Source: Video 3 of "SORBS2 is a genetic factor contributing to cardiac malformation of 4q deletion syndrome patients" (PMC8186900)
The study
The authors use lentiviral shRNAs to knock down SORBS2, a gene in the chromosome 4q interval that encodes a sarcomeric Z-line component and adaptor protein, in human embryonic stem cells (H1 line). They differentiate these cells into cardiomyocytes in a chemically defined medium (CHIR99021, then Wnt-C59) and also study mouse mutants and patients.

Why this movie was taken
It shows living cultures at differentiation day 20 carrying the second of two SORBS2 shRNAs. Companion movies show control cells and cells with the first shRNA. Single panel, red fluorescence only. The paper does not name the red signal for this movie; the shRNA vector carries a Cherry reporter, so it is probably that, marking vector-carrying cells rather than a specific structure or calcium. The printed clock runs from 16.340 to 19.647 s, so the clip covers about 3.3 s. Scale bar 100 µm.

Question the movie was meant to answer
What contractile activity, if any, do day-20 cells with this shRNA show, and how does the cell layer move over time?

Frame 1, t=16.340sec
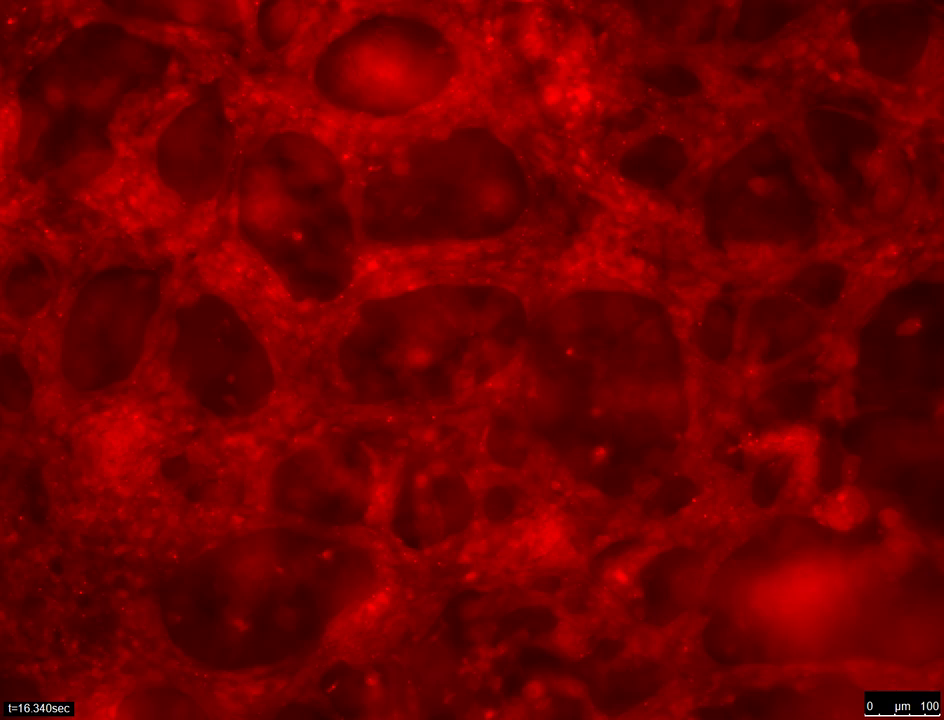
The culture is a sheet of H1-derived cells, 20 days after CHIR99021 switched on Wnt signalling to make mesoderm and Wnt-C59 then blocked Wnt secretion to steer that mesoderm toward heart. In such cultures, cardiomyocytes usually beat by this stage: a depolarization spreads through gap junctions, calcium is released inside each cell, and sarcomeres shorten. Z-lines anchor the actin filaments and pass force between sarcomeres, and SORBS2 sits there as an adaptor. Its loss could therefore weaken contraction, but it could also leave fewer cells becoming cardiomyocytes, and motion alone cannot separate these. Spontaneous beating is often near once per second, so 3.3 s could hold a few beats, although a slow rhythm could be missed.

The cells have joined into a continuous meshwork of strands around rounded, dim spaces, many 100-250 µm across. The signal, probably the vector's Cherry, fills most strands, suggesting widespread vector carriage but not measuring how much SORBS2 remains. Brighter patches are probably thicker, piled-up cells, and the blurred glow within two spaces probably comes from cells above or below focus. No sarcomeres are resolved, so cardiomyocytes cannot be told from other cells, and one frame cannot say whether the sheet is resting or contracting. Strands and space borders shifting together and returning would reveal a beat.

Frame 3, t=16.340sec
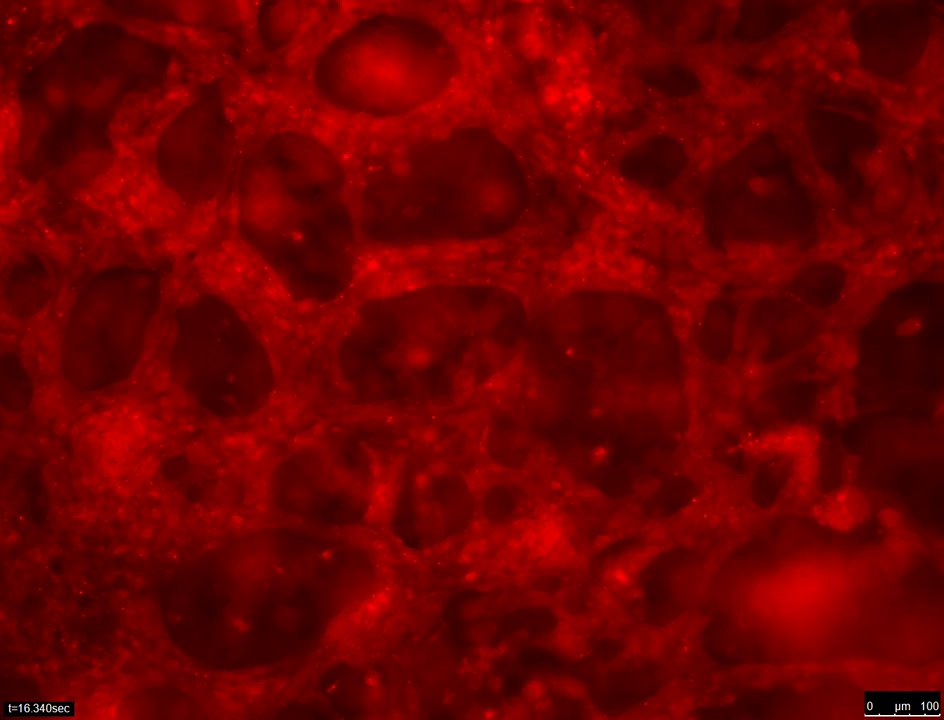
The sheet shows no contraction or relaxation here: strands, space borders and the small bright spots within the cells all keep their positions. The printed clock still reads 16.340 s, so these frames probably repeat one captured moment. The stillness therefore tells us nothing about whether the cardiomyocytes are quiescent, and cannot be counted as an effect of SORBS2 knockdown.

In other stem-cell-derived cardiomyocyte cultures, one contraction and relaxation usually takes a few tenths of a second or more, as calcium rises, myosin pulls on actin, and calcium is pumped back into the sarcoplasmic reticulum. The test needs the clock to advance. Any beating cells should then tug on the strands they are joined to, and non-contractile neighbours could be dragged along passively.

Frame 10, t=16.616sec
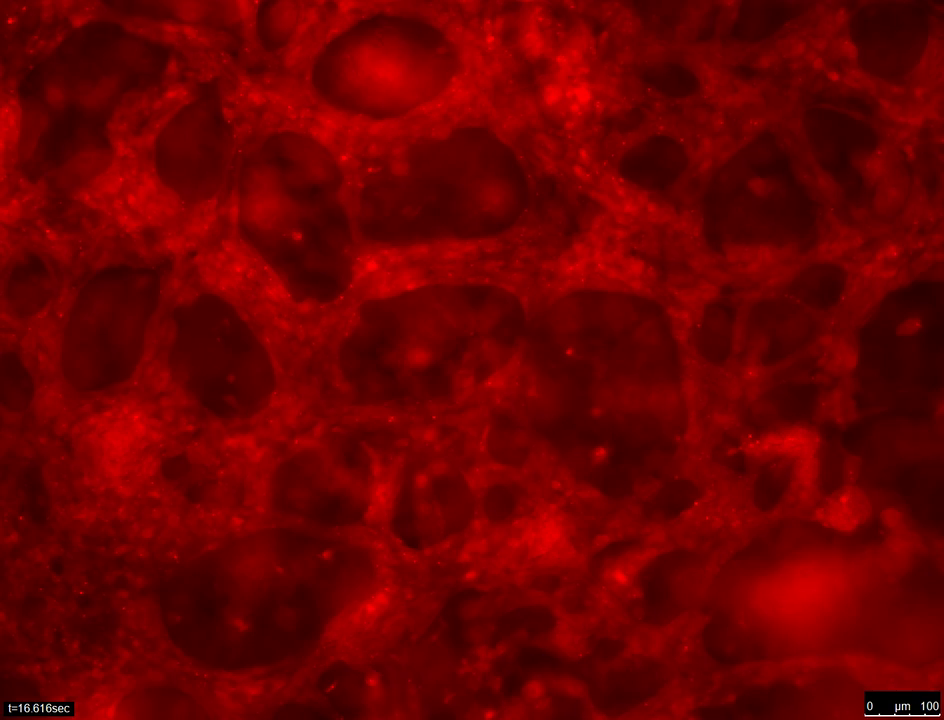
The sheet moves as the clock advances 0.276 s, and it moves in almost every part of the meshwork but unevenly. This fits contraction or relaxation by cardiomyocytes spread through the field. Displacement is largest on the right: the small bright spots in the strands below the bent, bright band move about 4-5 µm, and the strand bordering the far side of the large glowing space beneath them moves about 7 µm toward that space. Strands at the upper left move about 2-3 µm, and the space near the top edge widens as its lower border moves away. Spots inside the large central space stay put, which argues against drift of the whole dish.

Myosin pulling on actin within active cells would tug the strands joined to them, so the displaced cells need not all be contractile. Two time points cannot separate shortening from recoil, and only a return would establish a beat. Any weakness compared with controls cannot be judged from this movie alone.

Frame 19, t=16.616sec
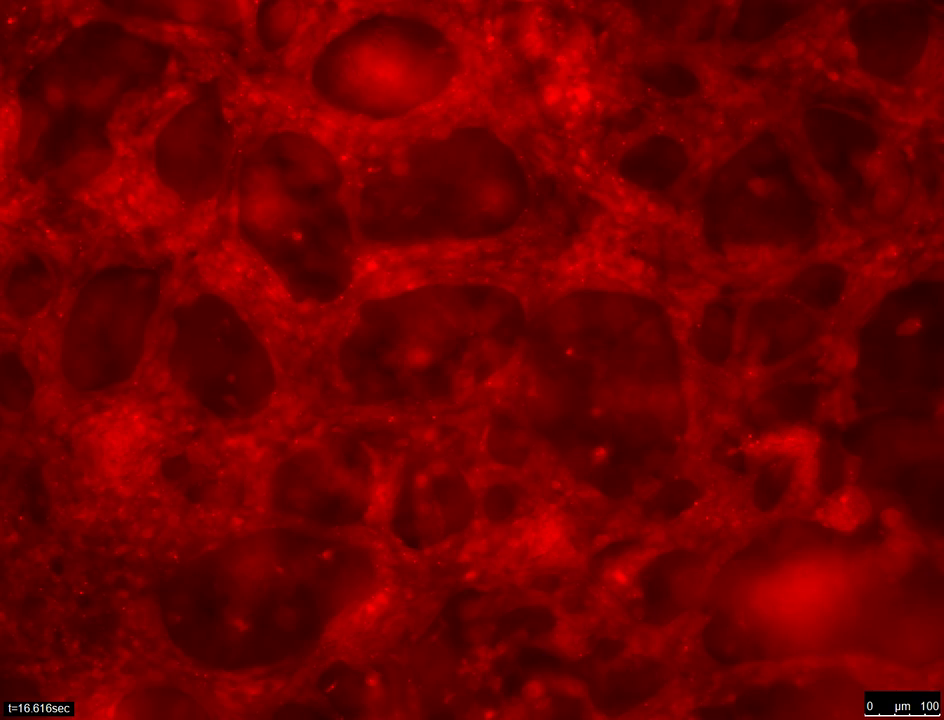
The sheet does not visibly move over this interval: strands, space borders and the bright spots in the right-hand strands stay where the last shift left them. The clock still reads 16.616 s, so this is probably one captured moment held on screen. The displaced strands have therefore not been shown to stay displaced, and this is neither a sustained contraction nor a pause between beats.

The hold does show how coarsely the movie samples the cells. If new images keep arriving about 0.28 s apart, the clip holds only about a dozen real time points. A cardiomyocyte twitch lasting a few tenths of a second would then be caught in one or two of them, and its peak shortening could fall between images. A small displacement could thus be a weak contraction or a stronger one sampled early or late, so the few micrometres seen so far do not measure the cells' full shortening.

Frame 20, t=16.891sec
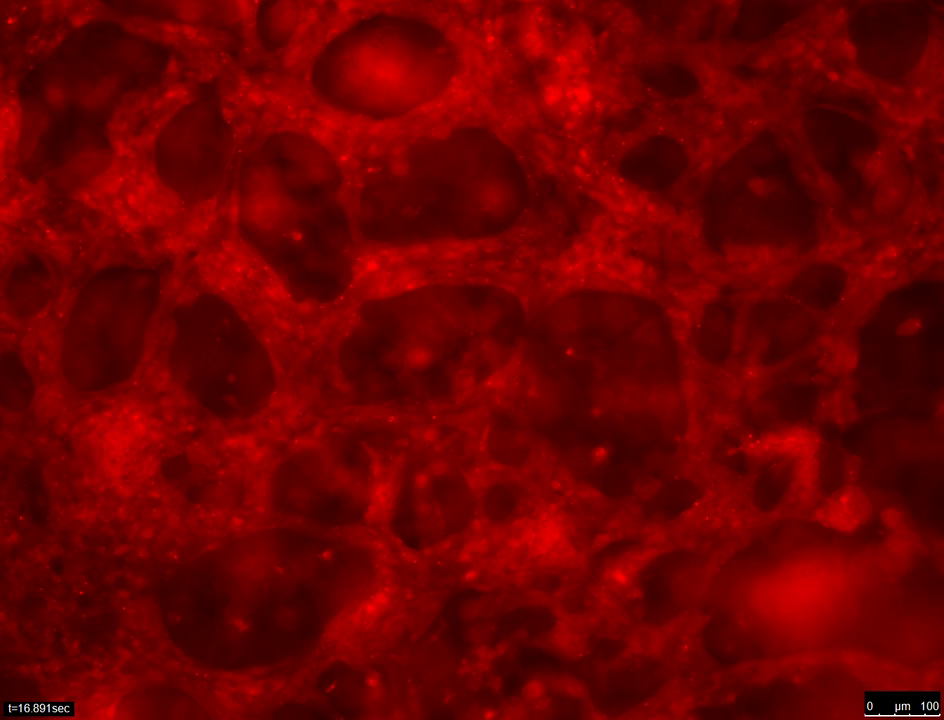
Most of the sheet is now mechanically quiet, but one part is still finishing its movement. Although the clock advances 0.275 s, the strands that shifted earlier, including those below the bent band, stay within about a micrometre of their new positions, and the space near the top keeps its widened outline. The exception is the strand on the far side of the large glowing space, which moves about 4-5 µm further in the same direction as before. A brief twitch that returned between images would be missed.

Without a return, a beat is still unproven. The cells were probably relaxing during the earlier shift and most are now resting: as calcium is pumped back into the sarcoplasmic reticulum, myosin releases actin and the stretched strands recoil to a stable length. A movement that fades away in one direction fits such a recoil, with this strand lagging. Shortening held steady for this long is possible but less typical of a twitch. If this is rest, the next contraction should carry the right-hand strands back toward their starting positions. A pause this short is normal between beats and does not by itself indicate an effect of SORBS2 knockdown.

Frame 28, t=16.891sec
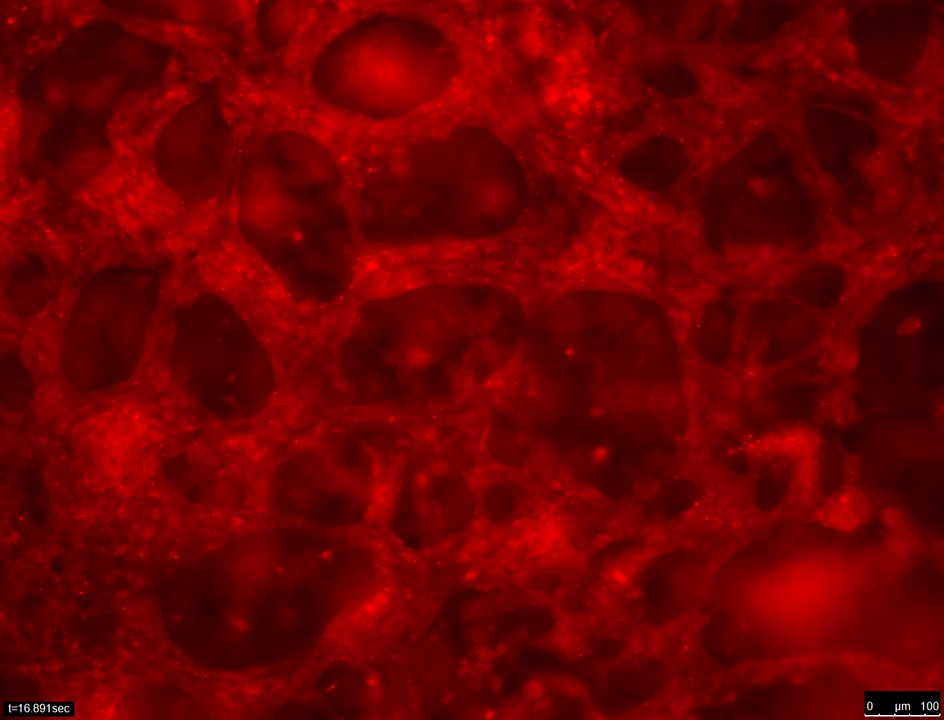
The sheet shows no new contraction or relaxation: the right-hand strands, the wall of the large central space and the bright spots around the bent band all hold position. The clock is still at 16.891 s, so this is probably the same captured moment, and it adds nothing to the evidence that the cells are resting.

Only about 0.55 s of real time has passed since the start, less than one cycle at a typical once-per-second rhythm. Stem-cell-derived cardiomyocytes are generally immature and often pace themselves: with little of the potassium current that stabilizes resting voltage, their membranes drift toward threshold between beats. If that happens here, the cells could be depolarizing without yet shortening, which this probable Cherry signal would not report. My earlier reading of the first shift as relaxation remains a guess until a return movement appears.

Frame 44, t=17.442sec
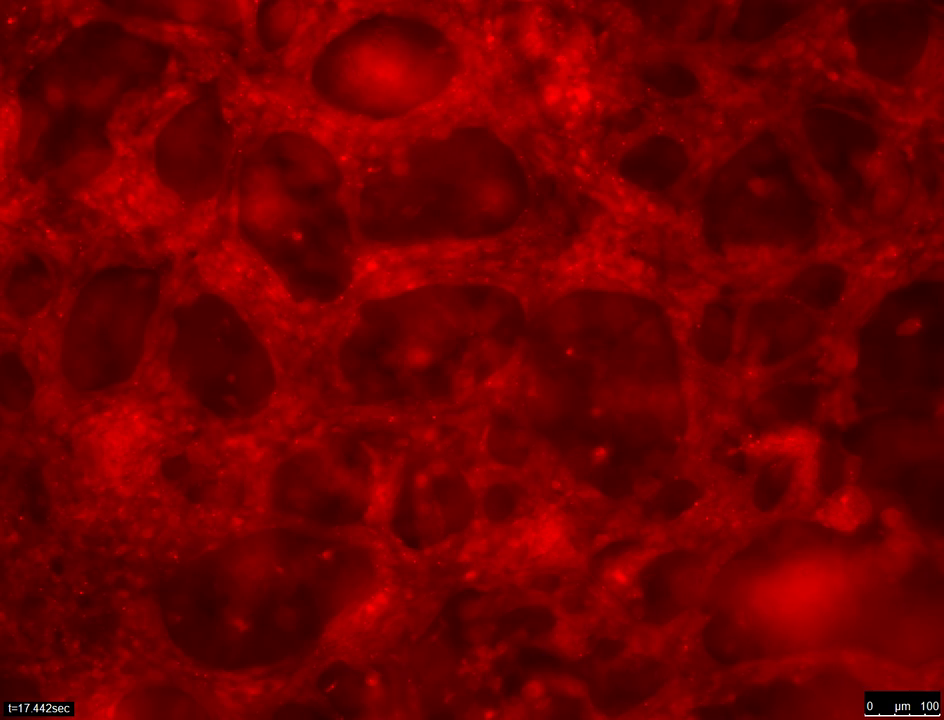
The sheet is mechanically quiet, and this time the pause is real. The clock advances 0.551 s through two new time points, yet the spots below the bent band, the strand beside the large central space and the space borders keep their positions. Nearly all strands have now held one configuration at four time points spanning about 0.83 s; the late-moving strand beyond the glowing space has held it for the last three.

That favours rest over held shortening. Twitch force normally falls as calcium is pumped back into the sarcoplasmic reticulum and out of the cell, so cardiomyocytes would be unlikely to stay shortened this long without visible relaxation. The first shift was therefore probably the end of a relaxation, although a single non-beating displacement remains possible without a return.

If it was a beat, the cycle probably lasts more than about 0.8 s, unless a brief or weak twitch fell between images. Slow pacemaking or failed activation could both explain the pause, and neither can yet be attributed to SORBS2 loss.

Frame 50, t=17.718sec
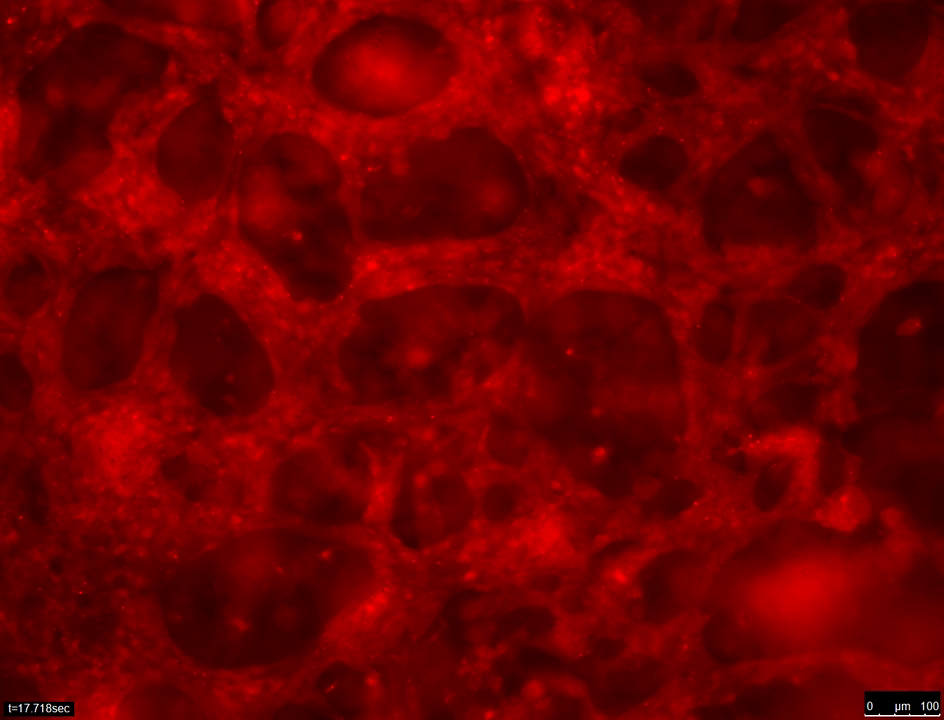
Cardiomyocytes in or near the left half of the meshwork are probably beginning to contract or tugging weakly on their neighbours, ending the mechanical rest there. As the clock advances 0.276 s, strands across the left and lower middle shift by only about 1-2 µm, mostly toward the left edge. The right-hand one of the paired left spaces and the small space at the left edge draw in slightly, and the space near the top starts to narrow. The right side barely moves: the spots below the bent band shift by a micrometre or less and the right wall of the large central space holds still, so the whole dish has not drifted.

The right-hand strands have not returned to their starting positions, so the earlier shift remains unproven as a beat. In hESC-derived cardiomyocyte monolayers, conduction was about 35 mm/s at day 18 (PMC5339708), which would carry excitation across this 1.25 mm field in roughly 35 ms. One-sided motion therefore suggests either an image caught at the very onset of a shared beat, or patchy contractile cells pulling locally. The next time point should help: spread to the right would favour a shared beat, whereas movement confined to the left would favour local activity.

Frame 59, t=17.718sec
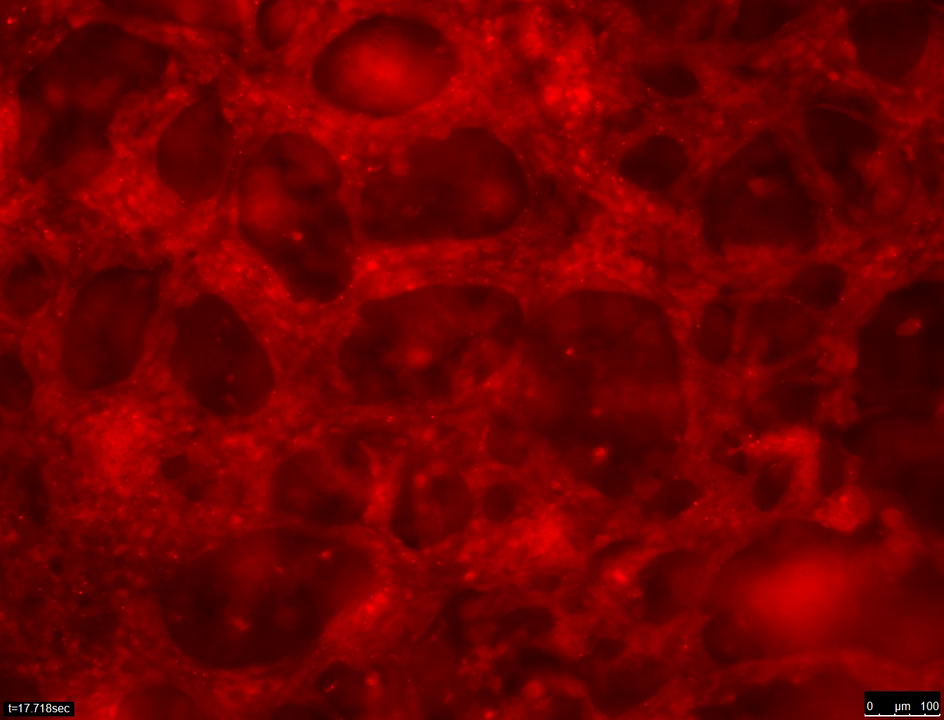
The sheet neither contracts further nor relaxes here: the borders of the left-hand spaces stay slightly drawn in, and the right-hand strands and the spots below the bent band hold position. The clock is still at 17.718 s, so this is probably the same captured moment. It cannot show whether the left-hand pull is sustained, or whether it fails to spread to the right.

The two shifts seen so far are separated by roughly 0.8-1.4 s. If the first was the end of a relaxation and the second the start of the next contraction, a full cycle would be somewhat longer than that gap, because it also includes the time spent shortening and relaxing. Such a rhythm would be plausible for self-pacing stem-cell-derived cardiomyocytes. However, the first shift involved both sides of the meshwork and this one so far only the left, so a local pull by a separate contractile patch remains possible, and no beating rate can yet be assigned.

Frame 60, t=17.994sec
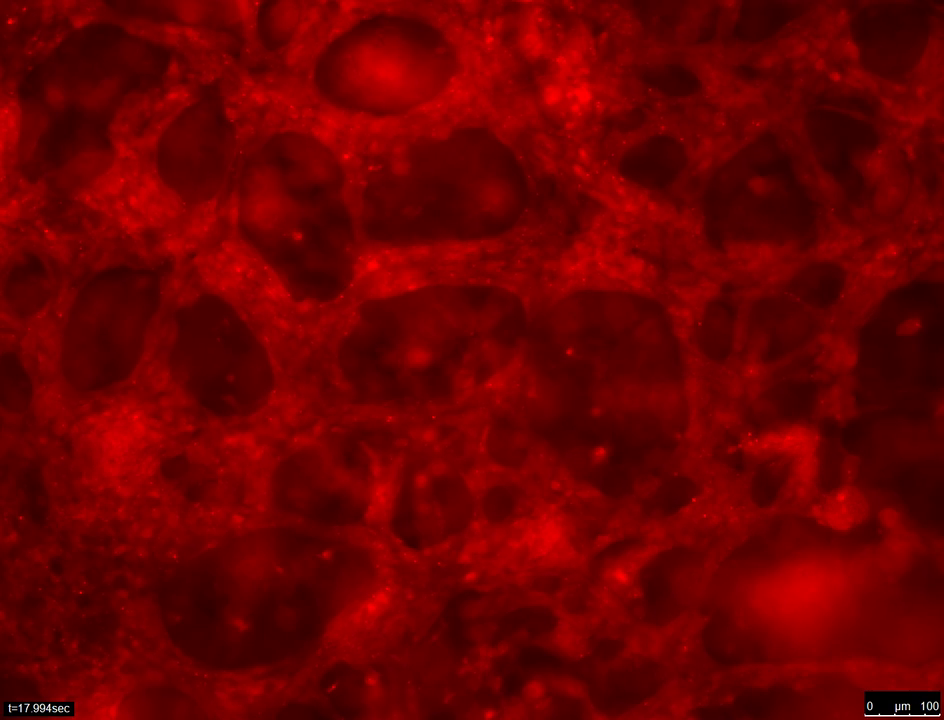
Cardiomyocytes are now probably shortening across the whole meshwork, most visibly on the right, where the rest ends. As the clock advances 0.276 s, the spots below the bent band, the small space beneath it and the rounded cell clump beside it move about 4-5 µm up and to the left. The right wall of the large central space moves up and to the right, so those strands converge, as expected when myosin pulls on actin. Upper-left strands also move 2-3 µm. Not every space closes: the small space beneath the bent band narrows, while the large glowing space below is stretched open as its far border moves about 10 µm or more away. Spots inside the central space stay put and rule out drift.

The space near the top narrows again, and strands on both sides return to within about a micrometre of where they began at 16.340 s. This is the first return, and it supports reading the first shift as relaxation. Movement on the right after the left also favours a shared beat caught at onset, although separate patches remain possible. If this completes a cycle, the rhythm is very roughly one beat per 1.6 s. These knockdown cells therefore probably still contract, with strength relative to controls unknown.

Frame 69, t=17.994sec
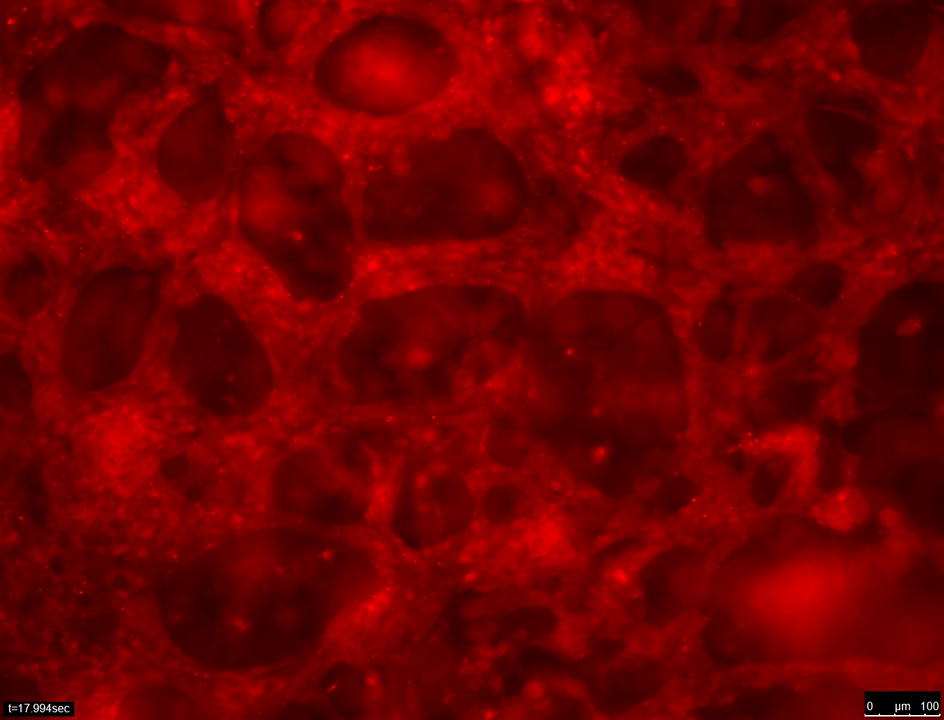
The sheet shows no further shortening or recoil here: the strands drawn together on the right, the wall of the large central space and the small spots within the cells all hold position. The clock is still at 17.994 s, so this is probably the same captured moment, and it cannot show that the cells are holding tension.

The next new time point is the useful one. If this is a twitch, calcium should soon be pumped away and myosin should release actin. Elastic recoil, from titin inside the cardiomyocytes and from stretched neighbours and matrix around them, would then carry the right-hand strands back to the configuration they held during the pause, and the space near the top should widen again. If the strands instead stay put over several real time points, a slow or non-beating displacement would become more likely. The beat interval of about 1.6 s still rests on a single possible cycle.

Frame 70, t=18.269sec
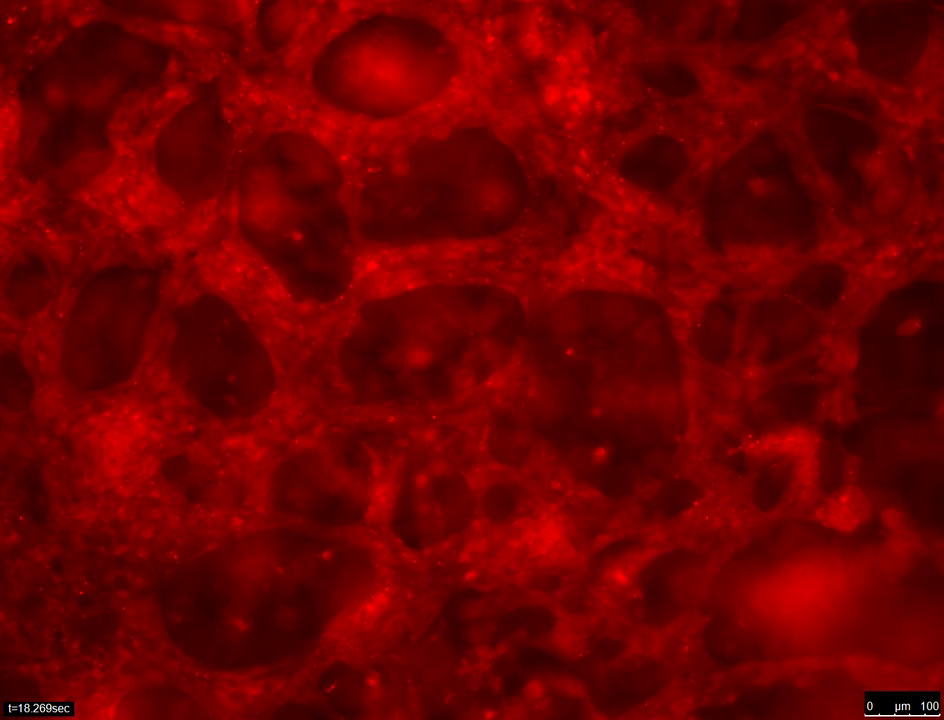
Cardiomyocytes in the meshwork are now relaxing, which completes a contraction and return and makes a beat the best explanation. As the clock advances 0.275 s, the spots below the bent band, the small space beneath it and the rounded clump move about 4-5 µm down and to the right, reversing the last shift, while spots inside the large central space stay still. Calcium is probably being cleared from the cytosol, so myosin releases actin and stretched elastic elements recoil.

The space near the top widens again, and so does the right-hand one of the paired left spaces that had drawn in. Most strands are within a micrometre of rest. The far border of the glowing space has recoiled only about halfway, with roughly 5 µm left to go, just as it lagged after the first shift. Relaxation on both sides in the same interval favours one shared, electrically coupled beat over independent patches.

This recoil comes about 1.65 s after the similar first shift, suggesting roughly 36 beats per minute, although this is only one interval. These knockdown cultures therefore very probably still beat; their strength and rate relative to controls cannot be judged here.

